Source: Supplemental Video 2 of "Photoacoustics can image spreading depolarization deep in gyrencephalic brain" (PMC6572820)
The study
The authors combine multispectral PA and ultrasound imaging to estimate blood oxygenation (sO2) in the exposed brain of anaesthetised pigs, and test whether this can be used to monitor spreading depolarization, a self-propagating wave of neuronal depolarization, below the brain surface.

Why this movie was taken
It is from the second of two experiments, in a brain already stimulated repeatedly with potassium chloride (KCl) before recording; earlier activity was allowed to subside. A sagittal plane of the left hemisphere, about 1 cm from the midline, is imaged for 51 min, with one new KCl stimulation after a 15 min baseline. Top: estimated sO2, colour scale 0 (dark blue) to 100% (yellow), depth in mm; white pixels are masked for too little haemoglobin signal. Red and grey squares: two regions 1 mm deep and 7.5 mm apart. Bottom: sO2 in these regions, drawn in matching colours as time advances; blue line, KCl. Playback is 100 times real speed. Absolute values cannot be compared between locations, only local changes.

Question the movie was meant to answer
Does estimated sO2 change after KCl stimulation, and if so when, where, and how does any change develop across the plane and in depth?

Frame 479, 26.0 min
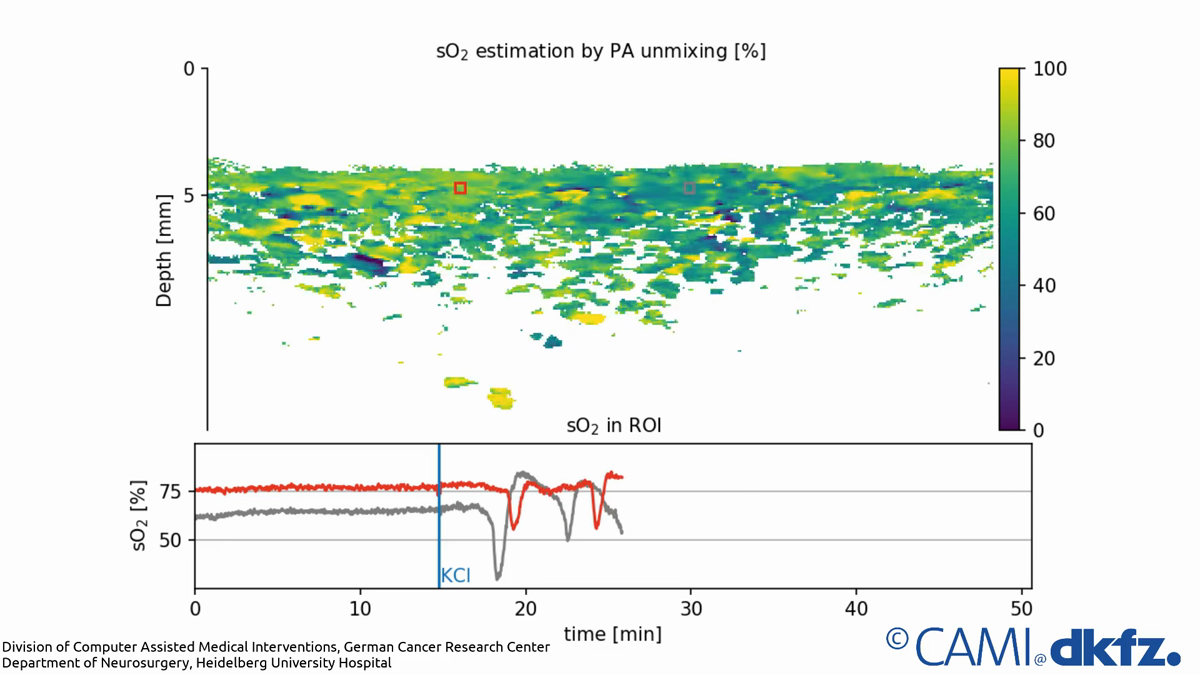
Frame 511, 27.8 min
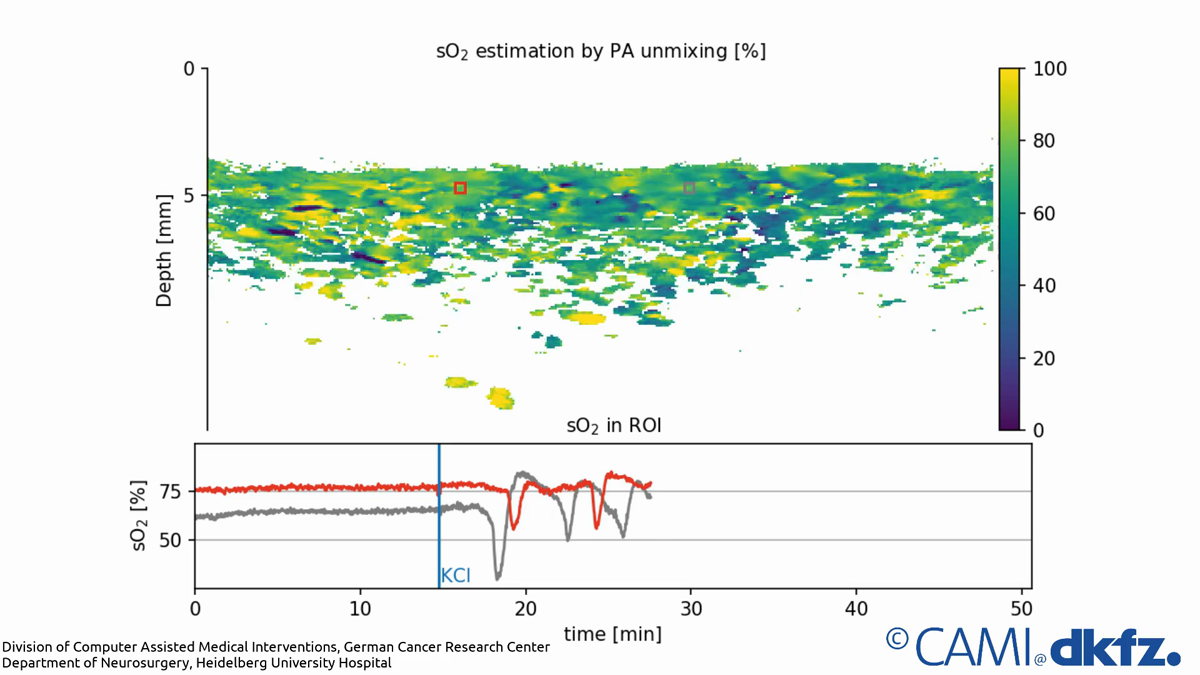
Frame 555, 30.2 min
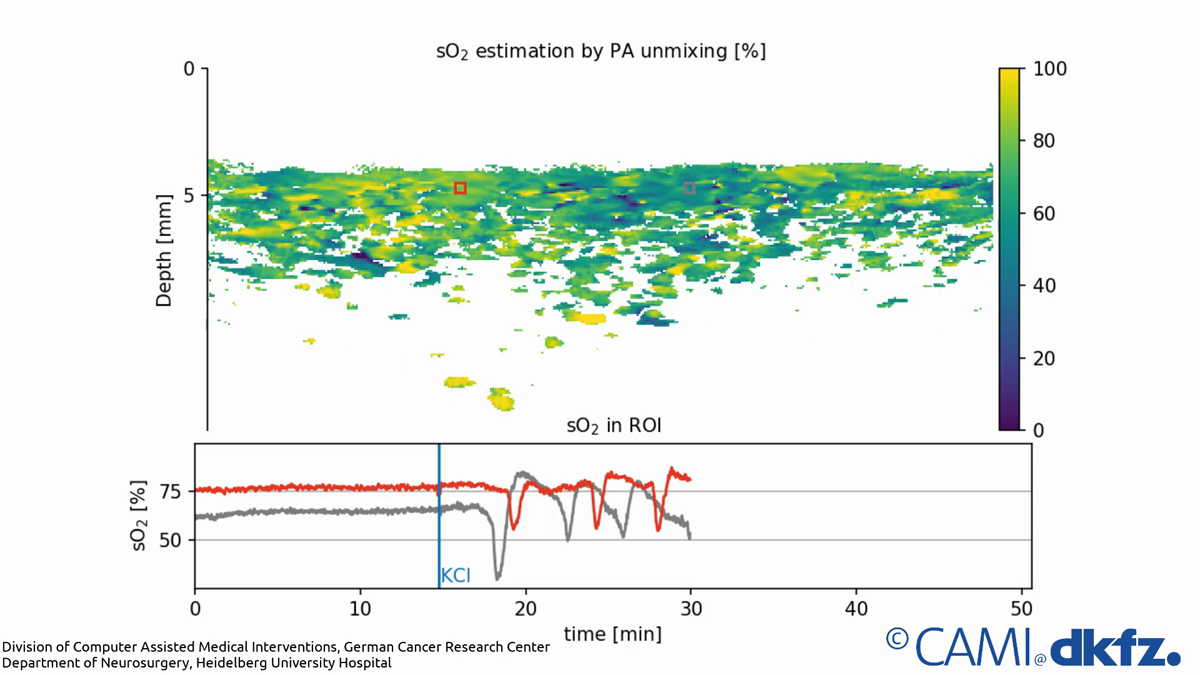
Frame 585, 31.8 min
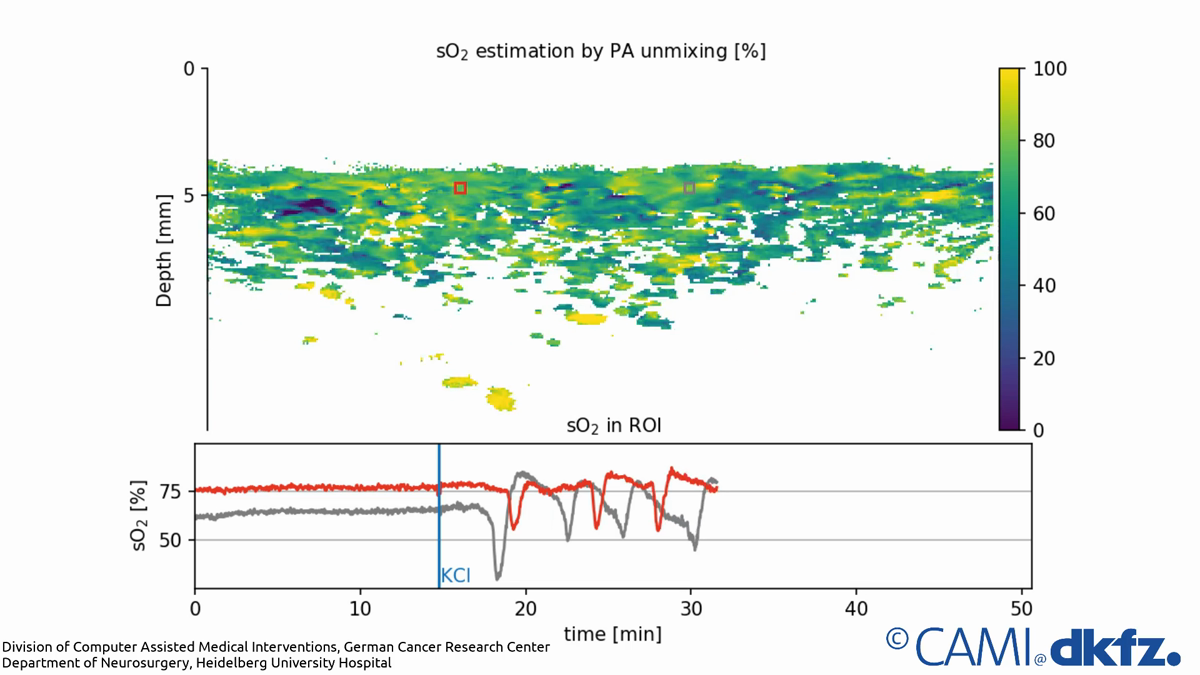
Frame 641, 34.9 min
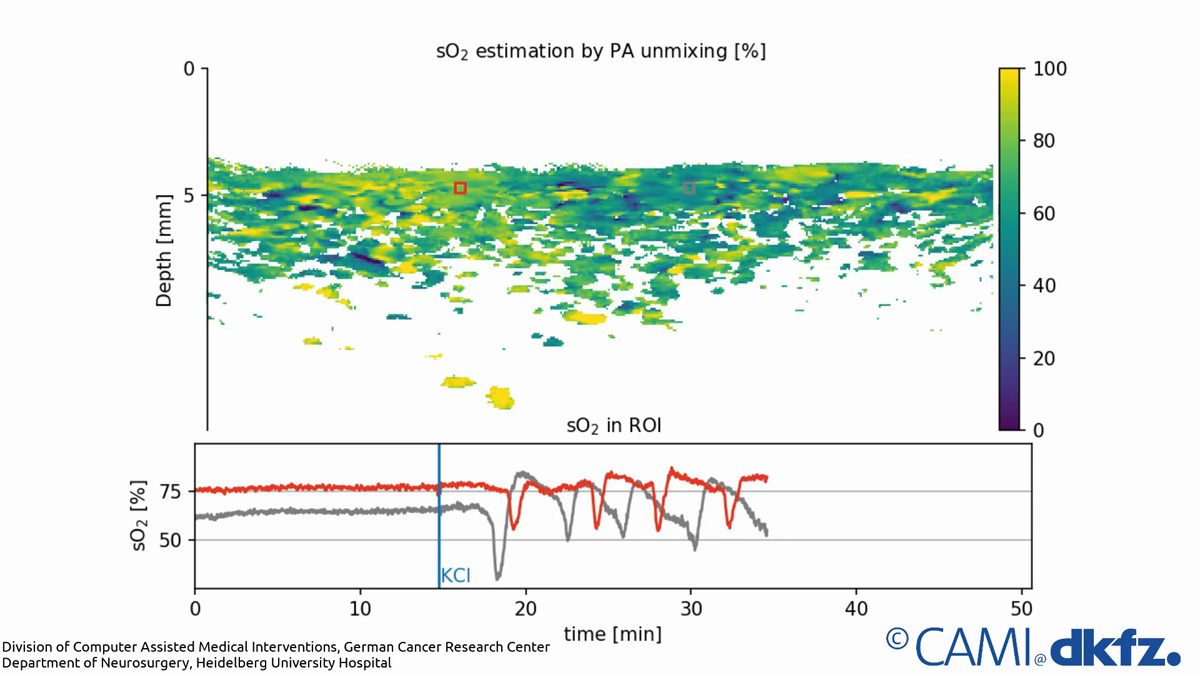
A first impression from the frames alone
Deep deficits lag the shallow front, possibly a wave descending a folded cortical bank. Seen: beneath the lower-reading site, deficits are readable to about 3.3 mm and lag shallow ones by up to 0.8 min. From about 43.7 to 45.2 min low patches occupy deeper tissue there, along a slanted edge, although the site itself has already rebounded. Inference: 3.3 mm in 0.8 min is about 4 mm/min, close to lateral front speed, so the wave may travel down a sulcal bank or deeper grey matter. If real, this is subsurface propagation that surface imaging misses. Late venous drainage or optical bias from overlying blood could also give low deep values, though deoxygenated blood above raised rather than lowered another deep patch.

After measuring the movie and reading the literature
Oxygen dips often reach deep cortex late
At one site in one pig brain, the brief oxygen drop about 4 mm down came before the surface drop in 1 of 7 waves and 0.2 to 0.9 minutes after it in the other 6, but most of the late, slanted deep low-oxygen edge was an old standing deficit, and whether a fold explains the delay was not tested.

What cannot be tested comes first. Whether a fold lies under this site, whether neurons depolarize late at depth, and whether modelled light would reproduce the lag all need data that neither the paper nor its movies give. The delay below is measured; its cause is not.

A spreading depolarization briefly exhausts oxygen as it passes, so the oxygen dip can mark arrival. I decoded the colours back to sO2 and timed each dip by depth. At the lower-reading site, 3.6-4.3 mm down, the dip leads the surface in 1 of 7 waves (0.44 min) and lags in 6 of 7 (0.22, 0.33, 0.33, 0.44, 0.87, 0.87 min). Around 4 mm, 7 of 8 well-correlated columns show a positive lag, 3 of 8 above half a minute.

Much of the first reading does not hold. The front does not simply sink: a layer at 2.4-3.0 mm stays nearly in step with the surface in 7 of 7 waves, deeper than 4.4 mm timing scatters, and one neighbouring column has no lag in waves 6-7. About 4 mm/min fits 2 of 6 lagging waves. The slanted edge at 43.7-45.2 min was already low at 38-42 min in 3 of 4 deep regions; it is a lasting deficit that ends near 45.3 min.

Optical bias from blood above is unlikely: negative copies of overlying signals explain 0.00 of the deep trace overall, 0.24 in wave 7. Positive copies explain 0.66, which fits a shared wave but would also fit acoustic leakage. Vessel-specific timing is open too.

The single-wave movie of another pig offers indirect support. At one place on the right, the dip moves from 25.2-25.7 min near the surface to 26.3-27.0 min at 7-10.5 mm image depth, where the registered slice shows a sulcus. It is one wave with small dips and imperfect depth order; three other deep places showed no clear dip.

Fig 5a of the paper plots the deep region, lead and lags included, without remark in the text read. Top-down spread that changes through a cluster is known from rat electrodes. What is left is wave-by-wave depth timing in one pig, with one reversal.

My reading is a tilted, uneven front in folded or layered grey matter (about 50%), with layered top-down spread, vascular timing and clutter as live rivals. The co-registered ultrasound of this plane and a laminar electrode would decide.

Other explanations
1. Within-cortex top-down spread with deeper layers delayed, more so late in a cluster (about 20%). For: reported in rat; lag is largest in waves 6-7 (2 of 7). Against: 3.6-4.3 mm is deep for flat pig cortex; order non-monotonic; deep dips do not fade (24 and 21 points in waves 6-7).

2. Vascular timing, late venous drainage or different vessels (about 14%). For: ROI 4 was placed near a larger vessel; sO2 is a blood signal. Against: deep leads in wave 1; dip as sharp as at the surface. Not excluded.

3. Acoustic clutter copying upper layers downward (about 13%). For: 2.4-3.0 mm resembles 0-1.2 mm, and 3.6-4 mm resembles 1.6-2.4 mm (a check matrix); positive-only fit R2 0.66 over all waves, 0.84 in wave 6. Against: no common echo spacing in sO2 or HbT; shallow layers alone fit wave 6 poorly (0.19), and a copy would still need a truly late layer at 1.5-2.3 mm.

4. Spectral colouring of static deep blood (about 3%). It should be inverse and simultaneous; negative-only copies give R2 0.00 overall, 0.00 in wave 1, 0.01 in wave 6, 0.24 in wave 7. The wave 7 value is not zero, and no Monte Carlo model was run.

5. For the slanted edge only: a standing post-wave deficit, not a front (about 85%; low already at 38-42 min in 3 of 4 deep regions).

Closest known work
Nearest opened: PMC10676372 (passages). In rat, KCl waves start superficially, run top-down, stop at different depths, and it cites waves changing depth as clusters advance. Same: later deep arrival, cluster dependence. Differs: electrodes, smooth cortex, depths around 1.5 mm, no oxygen.
PMC6572820 (opened, source): same data, plots the deep ROI but does not remark on timing.
PMC5602748 (passages): wave paths on reconstructed human gyri and sulci; cites superficial tropism and swine branching. Differs: surface electrodes.
PMC4735361, PMC4350394 (openings only): models on folded cortex. PMC5736969 (opening only): layer-4 initiation of anoxic depolarization in slices.
Left as new: wave-by-wave oxygen-dip timing at depth in pig cortex, with one reversal (1 of 7). No paper found gives this, but the swine surface-imaging papers (Santos, Scholl) were not retrieved.

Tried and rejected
Fluence colouring by sign-constrained regression: rejected as main cause, without a fluence model. Fixed-spacing echo: no common spacing; local clutter not excluded. Mask flicker: only pixels valid in over 60-70% of frames used. HbT timing at depth: unusable through slow drift. Slower tissue as cause of growing lag: not supported, since grey-to-red surface delay was 0.98, 1.85, 2.18, 2.07, 2.07, 0.98, 0.98 min, short again in waves 6-7 when the deep lag is longest. Re-entrant loop through the right side: right-half waves follow irregularly and skip after 36 min; the plane cannot show the path. A check failed on data type and was redone. Video 1 times in checks used a slightly wrong axis; a check is calibrated.

